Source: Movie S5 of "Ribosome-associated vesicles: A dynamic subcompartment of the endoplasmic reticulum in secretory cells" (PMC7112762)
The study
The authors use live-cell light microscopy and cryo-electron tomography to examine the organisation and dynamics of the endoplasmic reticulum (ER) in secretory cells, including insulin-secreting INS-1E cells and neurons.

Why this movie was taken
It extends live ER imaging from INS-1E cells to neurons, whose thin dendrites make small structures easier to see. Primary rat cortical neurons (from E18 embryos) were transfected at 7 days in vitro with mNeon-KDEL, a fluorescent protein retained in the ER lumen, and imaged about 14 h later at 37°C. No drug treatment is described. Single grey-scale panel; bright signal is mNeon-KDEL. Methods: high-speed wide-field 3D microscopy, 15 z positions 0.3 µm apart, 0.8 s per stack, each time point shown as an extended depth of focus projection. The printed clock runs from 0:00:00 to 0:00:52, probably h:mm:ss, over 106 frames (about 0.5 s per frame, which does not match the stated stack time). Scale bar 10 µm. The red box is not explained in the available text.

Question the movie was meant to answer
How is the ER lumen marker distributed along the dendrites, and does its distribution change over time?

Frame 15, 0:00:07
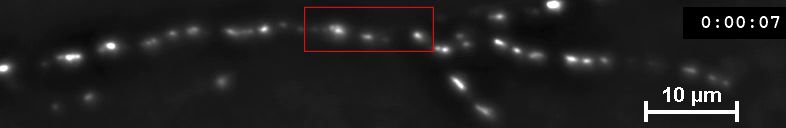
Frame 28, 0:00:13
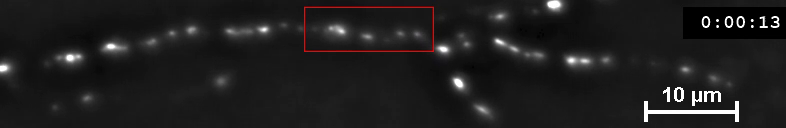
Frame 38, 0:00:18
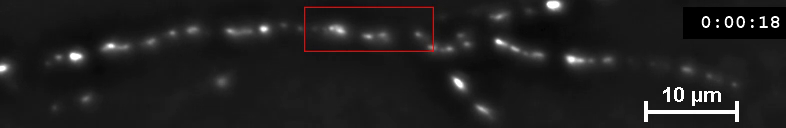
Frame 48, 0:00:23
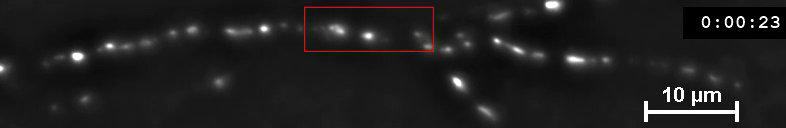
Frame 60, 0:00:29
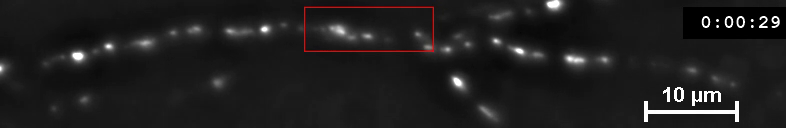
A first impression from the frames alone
Dilations round up, wait a few seconds, then stretch and release marker: a possible load, hold and release cycle. Seen: at least six bodies become compact and bright, hold, then stretch and split or disperse. Approximate compact periods are frames 13-19 (branch-side body), 14-27 (spot filled at 7 s), 27-31 (fused body), 43-52 (middle boxed body), 67-74 (lobed boxed body) and 73-88 (two-lobed body beyond the branch), so roughly 2-8 s by the printed clock. The notes treat these as separate events. Known: contraction of ER tubules or junctions has been proposed to drive lumenal flow in other cells. Inference: a dilation may round up after its connections close or go slack, then empty when a tubule is pulled or reopens. The order could also arise by chance, because bodies that change shape at random will often look round before they stretch, and some very bright bodies stay compact throughout.

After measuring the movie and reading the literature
Passing ER spot mimics load-hold-release in dendrite
Three of the six supposedly separate fill, hold and release events are one bright spot of endoplasmic reticulum marker travelling along the dendrite and meeting one stationary patch after another, which the paper already shows in a supplementary figure.

The tests that would settle mechanism (raw z-stacks, a membrane marker, photobleaching, a second neuron) cannot be run here, and exact addition of a passing spot to a static body failed as a full account of the signal. Within those limits, the proposed cycle is not supported.

The brightenings are real: global signal is stable, no frames are spliced, and drift is small. All six listed bodies are more compact inside the stated windows than before them. What fails is treating them as separate events.

Three of six, the branch-side, middle and lobed bodies in the red box, lie on one diagonal track. A single punctum dwells at the branch side until about frame 18, crosses the empty gap, reaches the middle body at about frame 42, leaves at about frame 53, enters the lobed body at about frame 61 and exits left. The middle body rises from about 9.5k to 18k and returns to 9.5-10k. Average speed across the middle body (1.53 px/frame) is near approach speed (1.63), though the punctum slows afterwards. Its displayed load is not constant: about 5.6k in the gap, up to 8k inside bodies, 3.3-4.7k between the middle and lobed bodies. Display scaling, or real fusion and exchange, could cause this.

The other three of six differ from one another. The fused body is two neighbours merging and separating without gaining signal; the spot fills as a strand retracts into it, but keeps its signal when it extends another; the two-lobed body is never round and its signal is constant.

Across tracked bodies, large losses are no commoner after round phases in S5 (0.068 vs 0.072, 31 tracks) and rarer in the parent Movie S4 (0.031 vs 0.058, 74 tracks). Against my reading, a regression in S5 finds a weak effect (p=0.007). At 6 s it also appears with time reversed, but at 8 s it does not, and one later S4 span reaches p=0.05 at 4 s. It is inconsistent across spans and uncorrected for many tests. An injected effect was detected.

S4 is the same field. It shows further puncta lighting bodies as they pass, two of them measured; that is repetition in time, not in cells.

The paper already presents this: Fig. S2B-C follows the same punctum through the same three bodies, and the text notes moving and stalling puncta. What remains new is a small signal accounting and a negative test in one field. Vesicle versus tubule bulge, and exchange at crossings, stay untested.

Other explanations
1. Independent load, hold and release at each dilation. Against: 3 of 6 events are one track; 2 of the other 3 do not load; loss is no likelier after compaction in S5 and less likely in S4. For: a regression at constant starting signal gives -0.106, p=0.007 in S5 at 6 s, and p=0.008-0.010 at 4 and 8 s. But reversed time gives -0.073, p=0.04 at 6 s; outside the box forward is -0.068, p=0.08 and reversed -0.111, p=0.008; S4 before and after the S5 span gives p=0.29 and 0.10. Not everything dismisses it: at 8 s in S5 forward is p=0.010 while reversed is p=0.36, and S4 after S5 at 4 s is p=0.05 forward and 0.88 reversed, uncorrected for many tests. About 5-10%.
2. Real fusion, mixing and budding of a similar package at each body. Fits the non-constant load and slowing; not excluded. About 35% as a detail of the transit.
3. Lumenal bulge in a continuous dim tubule rather than a free vesicle. Fits the fixed path and visible strands; not separable here. About 50%.
4. Focus or bleaching: stable global signal and a moving event argue against. Under 3%.
5. Random shape change in the 3 non-boxed events: about 60% for those.

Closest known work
PMC7112762 (source; opened) is nearest: same punctum, same bodies, same kymograph, and stalling. Left over here: signal accounting at crossings and a negative test of the cycle.
PMC2248189 (passages opened): lumenal KDEL reporter in neurons, dynamic remodelling and continuity by photobleaching loss; no transit through bodies in the passages read.
PMC2668765 (passages opened): NMDA-induced reversible fission of hippocampal ER, continuous at rest; whole-cell fission, not seconds-scale transits.
PMC11643642 (passages opened): model finding tubule pinching too weak for reported lumenal transport, fast peripheral-sheet contraction possible; theory, not dendrites.
PMC6314542, PMC6742417, PMC6362286, PMC11338522 (abstract openings only): ER nanoscale dynamics and neuronal ER shape; no such cycle in the text returned.

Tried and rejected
Drift, splices, bleaching, focus: do not explain the events. Exact additive superposition: rejected as a full account, since displayed punctum load is 5.3-5.8k in the gap, up to 8k in bodies and 3.3-4.7k between them. Roundness predicting loss: regression and simple rule, circular-shift nulls, time reversal, box exclusion, four lags, disjoint S4 spans: no consistent effect. Injected dependence was detected (-0.283 vs null SD 0.040 in S5; -0.173 vs 0.017 in S4), which sets sensitivity for that effect size only. Automatic transit screen: 30 of 53, chance rate unmeasured, not relied on. Not runnable: raw z-stacks, membrane marker, super-resolution, dwell distribution from isolated bodies, a second neuron. Limits: 8-bit projections, saturated cores, crowded windows.

